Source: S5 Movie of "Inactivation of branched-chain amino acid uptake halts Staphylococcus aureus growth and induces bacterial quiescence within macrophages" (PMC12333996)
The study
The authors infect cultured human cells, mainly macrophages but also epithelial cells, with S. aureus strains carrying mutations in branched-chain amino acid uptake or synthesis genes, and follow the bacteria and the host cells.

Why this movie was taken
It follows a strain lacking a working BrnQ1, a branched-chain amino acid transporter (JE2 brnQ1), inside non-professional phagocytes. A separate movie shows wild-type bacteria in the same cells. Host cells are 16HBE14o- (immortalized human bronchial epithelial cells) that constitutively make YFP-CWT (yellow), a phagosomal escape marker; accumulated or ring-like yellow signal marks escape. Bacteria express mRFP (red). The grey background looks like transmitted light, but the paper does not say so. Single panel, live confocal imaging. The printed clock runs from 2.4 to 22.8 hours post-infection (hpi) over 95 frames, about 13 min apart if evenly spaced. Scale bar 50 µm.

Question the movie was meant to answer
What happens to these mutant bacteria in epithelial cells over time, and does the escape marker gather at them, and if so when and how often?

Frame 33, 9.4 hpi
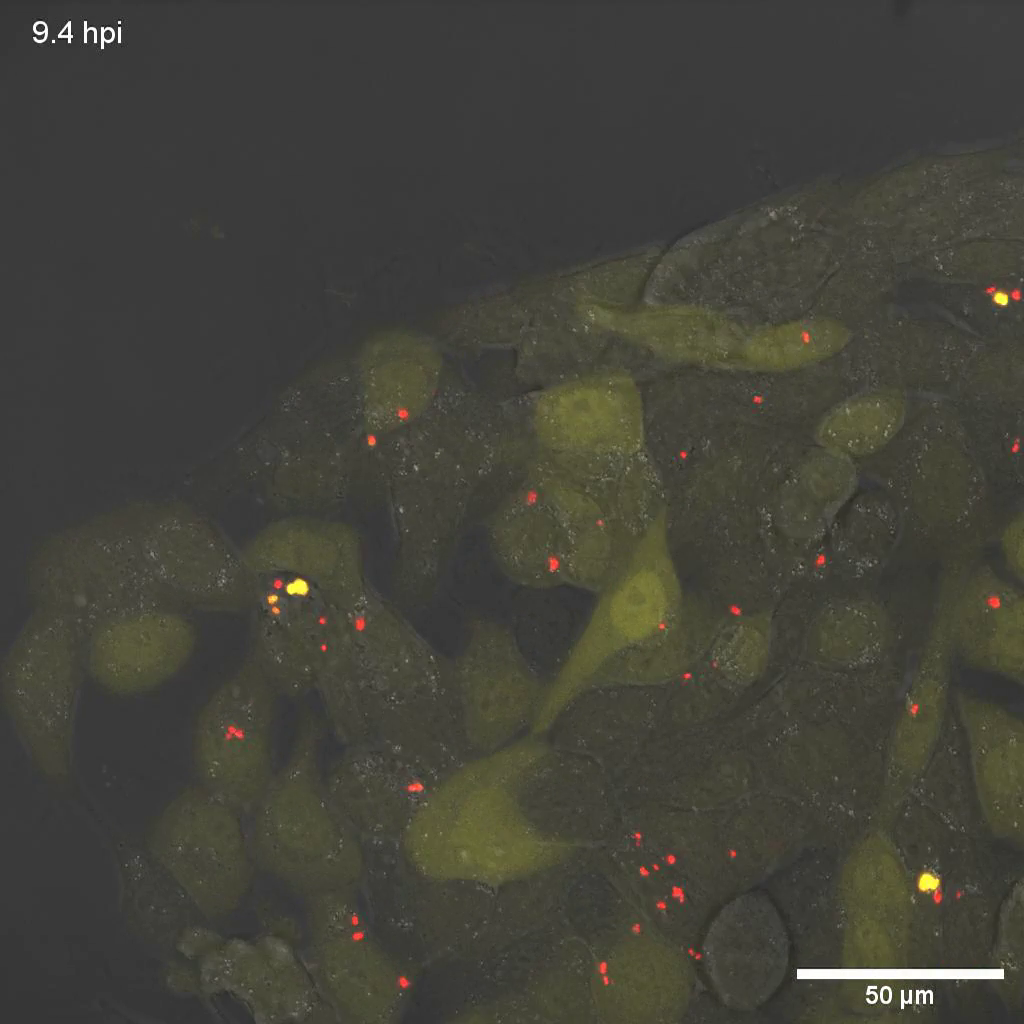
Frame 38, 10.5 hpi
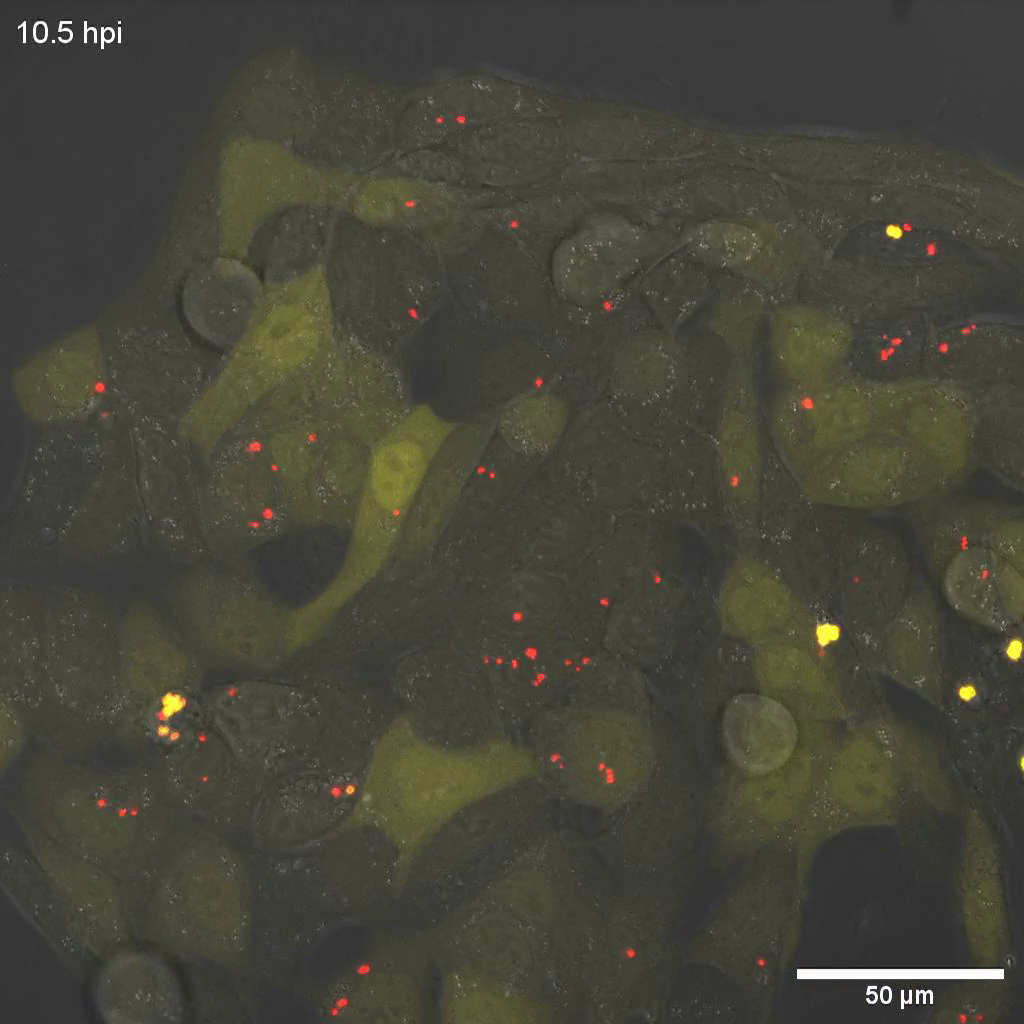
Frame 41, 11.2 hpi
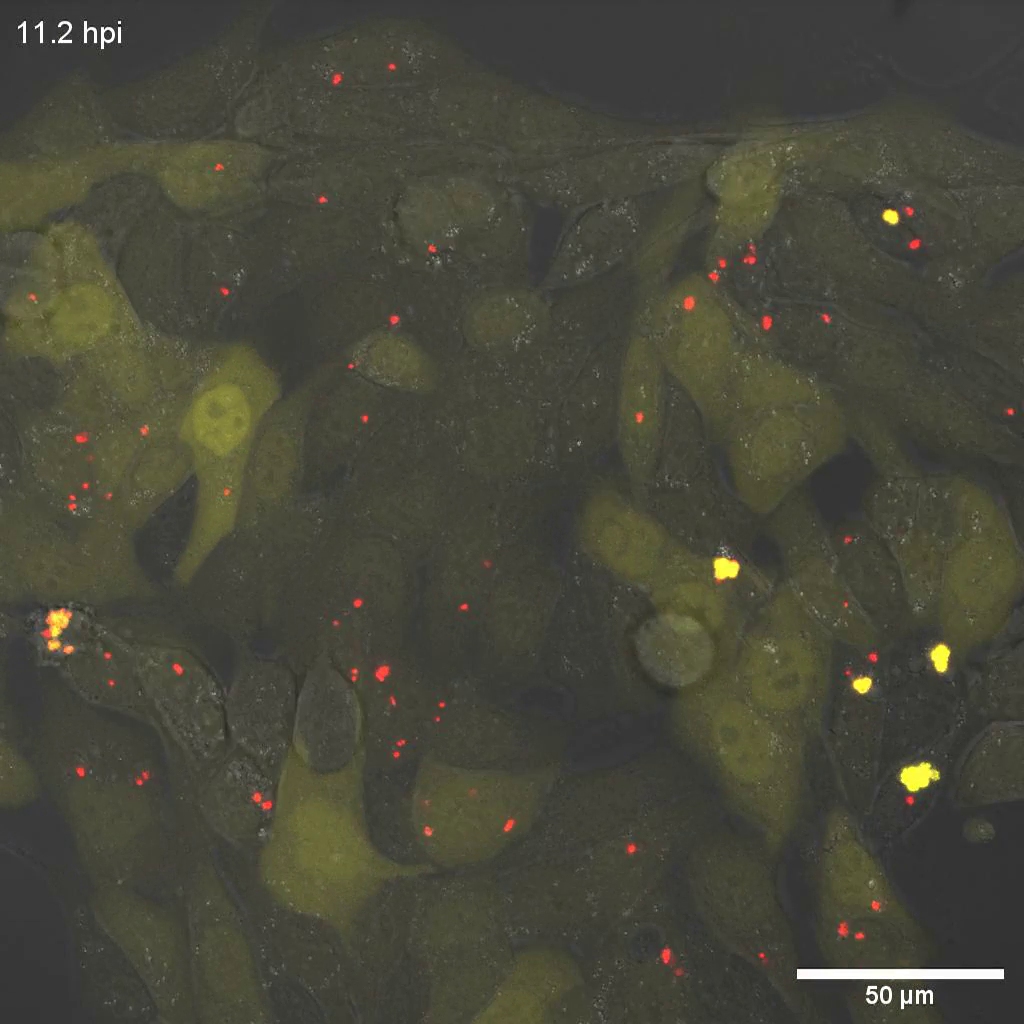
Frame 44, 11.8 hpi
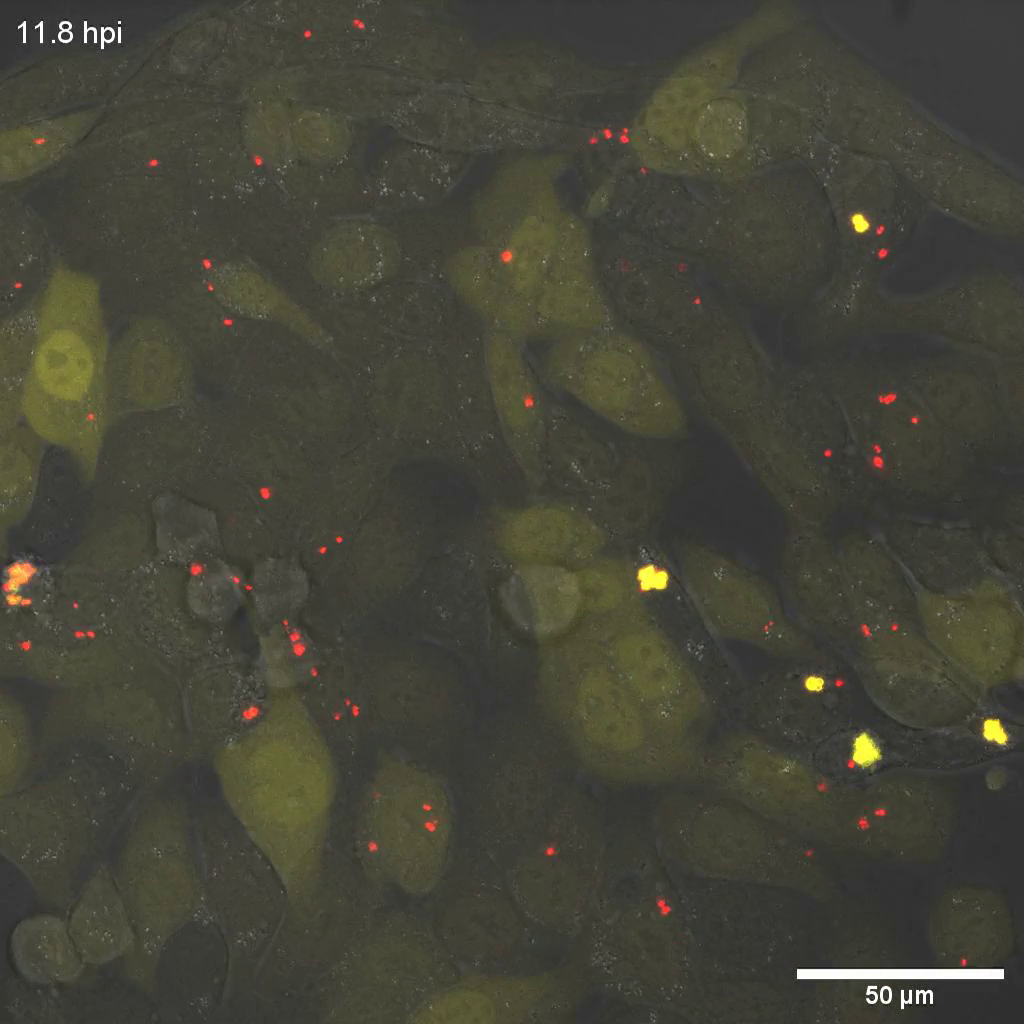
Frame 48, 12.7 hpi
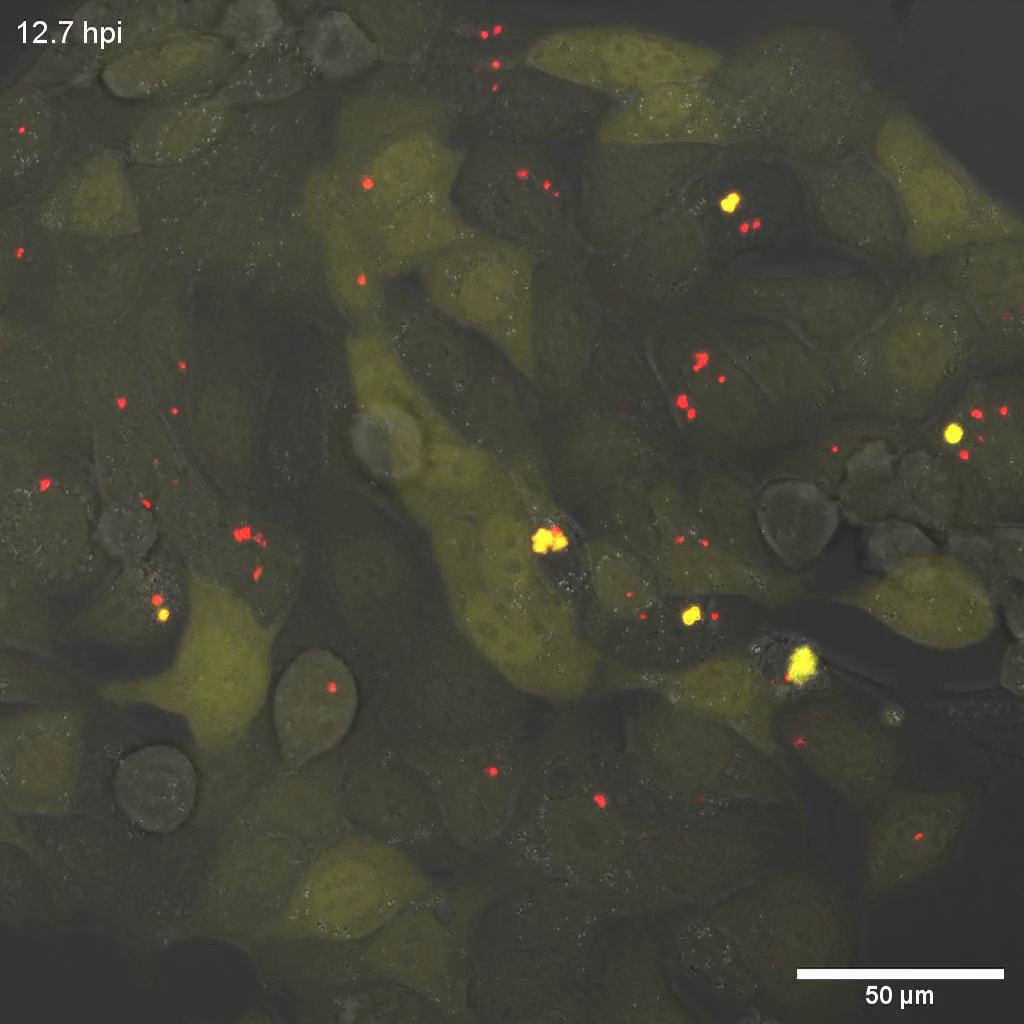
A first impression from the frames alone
One vacuole site may be damaged and resealed twice, then rupture for good. Seen: a spot gains YFP-CWT at 8.7-9.2 hpi and loses it, regains it at about 10.1-10.7 hpi and loses it again. A spot beside what looks like the same reporter-bright cell is then marked lastingly from 12.5 hpi to at least 14.4 hpi, while its partner stays unmarked. The notes treat the late escape as separate, but the shared bright neighbour suggests one site attacked repeatedly over about 4 h. Known: host cells can repair damaged endolysosomes. Inference: escape here may be a contest between slow toxin damage and repair, and the strain without BrnQ1 may be near the threshold. Bound reporter should outlast resealing, so its loss also needs explaining, for example by release, degradation or focus.

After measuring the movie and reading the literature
Escape marker twice fades from one bacterial site
At one pair of bacteria inside an airway cell, the signal for escape into the cell interior appeared weakly and vanished twice before coming on strongly and staying, which could mean a compartment that leaks and is closed again, although closing was never seen and wild-type bacteria show a similar flicker.

Seen at one site in one movie; the cause is untested. No membrane, acid or damage marker is available, and the wild-type check went against a role for BrnQ1.

S. aureus inside an epithelial cell must leave its vacuole before it multiplies. A yellow reporter that binds the bacterial wall shows when cytosol reaches the bacteria. The first reader suspected one site was breached, closed, breached, closed, then breached for good.

The sequence is there. Two red spots in a dim, granular cell beside a reporter-bright cell can be followed frame by frame. Yellow appears at 8.7-9.2 hpi, is gone for three frames, returns at 10.1-10.7 hpi, is gone for seven frames, and returns at 12.5 hpi until the site leaves view. Early peaks are 68-113, the late one 194-214. Most spots in the movie read below 16, but the off-frames here reach 41, once 51. Red stays at both losses, though it is saturated and about 17% lower at the first. Four other yellow sites do not dim. The neighbour's cytosol, at 30-36, is too weak to explain the peaks. The second episode shows a hollow ring, as wall binding predicts.

'One vacuole' is less secure. The spots merge between episodes, and in the first the yellow is on the left spot, then both, then the right. The pair is certain, the individual coccus is not.

Loss of a tightly bound reporter needs a cause. A resealed, acidifying compartment would dim YFP and spare mRFP. YFP's acid sensitivity is published; that it happened here is inference. Shedding, or two vacuoles alternating, remains possible.

In the wild-type movie one spot is ringed orange at frames 83-85, red at 86-88 and faintly orange at 89. So loss is not special to the mutant, and linking was too weak to compare rates. The full sequence was found in none of the three other movies opened.

The paper counts marked bacteria at fixed times and does not mention loss of marker. Its S4c figure shows another mutant site yellow at 5 h, weak at 6 h and strong at 7 h, without comment; focus contributes there. Transient damage followed by repair or recapture is described for M. tuberculosis phagosomes. I found no such report with the S. aureus wall-binding reporter.

This is a single example of a known kind of event. A pH-stable CWT reporter with galectin-3 and ESCRT-III, in fast z-stacks, would decide it.

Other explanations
Figures overlap and do not sum to 100.
(a) Two cocci or vacuoles alternating: 30%. For: merges at f33-35 and f43-46; marker left/both/right within f30-32. Against: both losses leave the whole pair unmarked, so loss still needs a cause.
(b) Shedding of weakly bound reporter after brief entry, without closure: 20%. For: early peaks are about half the late one. Against: no independent evidence of shedding; growing colonies do lose yellow but this pair does not expand at the losses.
(c) Focus change: 12%. For: single plane; red saturated and about 17% lower at the first loss; the S4c Fig site dims together with its red area. Against: red sum unchanged at f39-40 while yellow drops from 113 to about 31.
(d) Glow from or entry into the bright neighbour: 5%. For: episode 2 is 13-15 px from its edge. Against: neighbour cytosol reads 30-36; f30 is marked at 42 px, f41-42 unmarked at 14 px.
(e) Compression or frame artefact: 3%. May explain one-frame flickers, not 3- and 4-frame episodes.

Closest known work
Nearest, opened: PMC7710011. M. tuberculosis phagosomes in human iPSC macrophages lose LysoTracker and regain it; the authors infer transient damage followed by repair or recapture. Same: reversible breach of a bacterial compartment seen live. Different: bacterium, host cell, and a luminal acid dye instead of a wall-binding reporter. What is left as new: one S. aureus site in epithelial cells where the CWT escape marker goes on and off twice before staying.
PMC6329560 (opened by keyword): ESCRT and autophagy repair the M. marinum vacuole in Dictyostelium; a mechanism, not this reporter.
PMC5025175 (opened by keyword): YFP-CWT escape screen on cells fixed at 4 h; no marker loss found.
PMC13600698 (opened by keyword): S. aureus JE2 with CWT and Lysenin reporters in HeLa; escape as a proportion; no reversal found in the passages.
PMC3009963 (not opened, abstract only): YFP dims reversibly at low pH.
Seven searches found no report of YFP-CWT coming and going on S. aureus; they cover titles and abstracts of openly licensed papers only.

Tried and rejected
Rate comparison of mutant and wild type: rejected. Automatic linking broke the target into three tracks and swapped neighbours; most 'loss' hits were swaps or growing colonies by eye. The off-on-off filter gave 5 hits in each 16HBE movie (2,003 mutant and 1,282 WT windows). It missed the target in the mutant movie, so it is not a valid counter, and several hits are swaps (mutant f3, f34; WT f3) or lie in growing colonies (WT f13). No strain difference is shown either way.
Glow from the bright cell, frame-wide YFP drop and loss of red focus were tested and not supported at the target, the last only coarsely. Red of the WT reversing spot was judged by eye, not summed. The first flow script timed out.

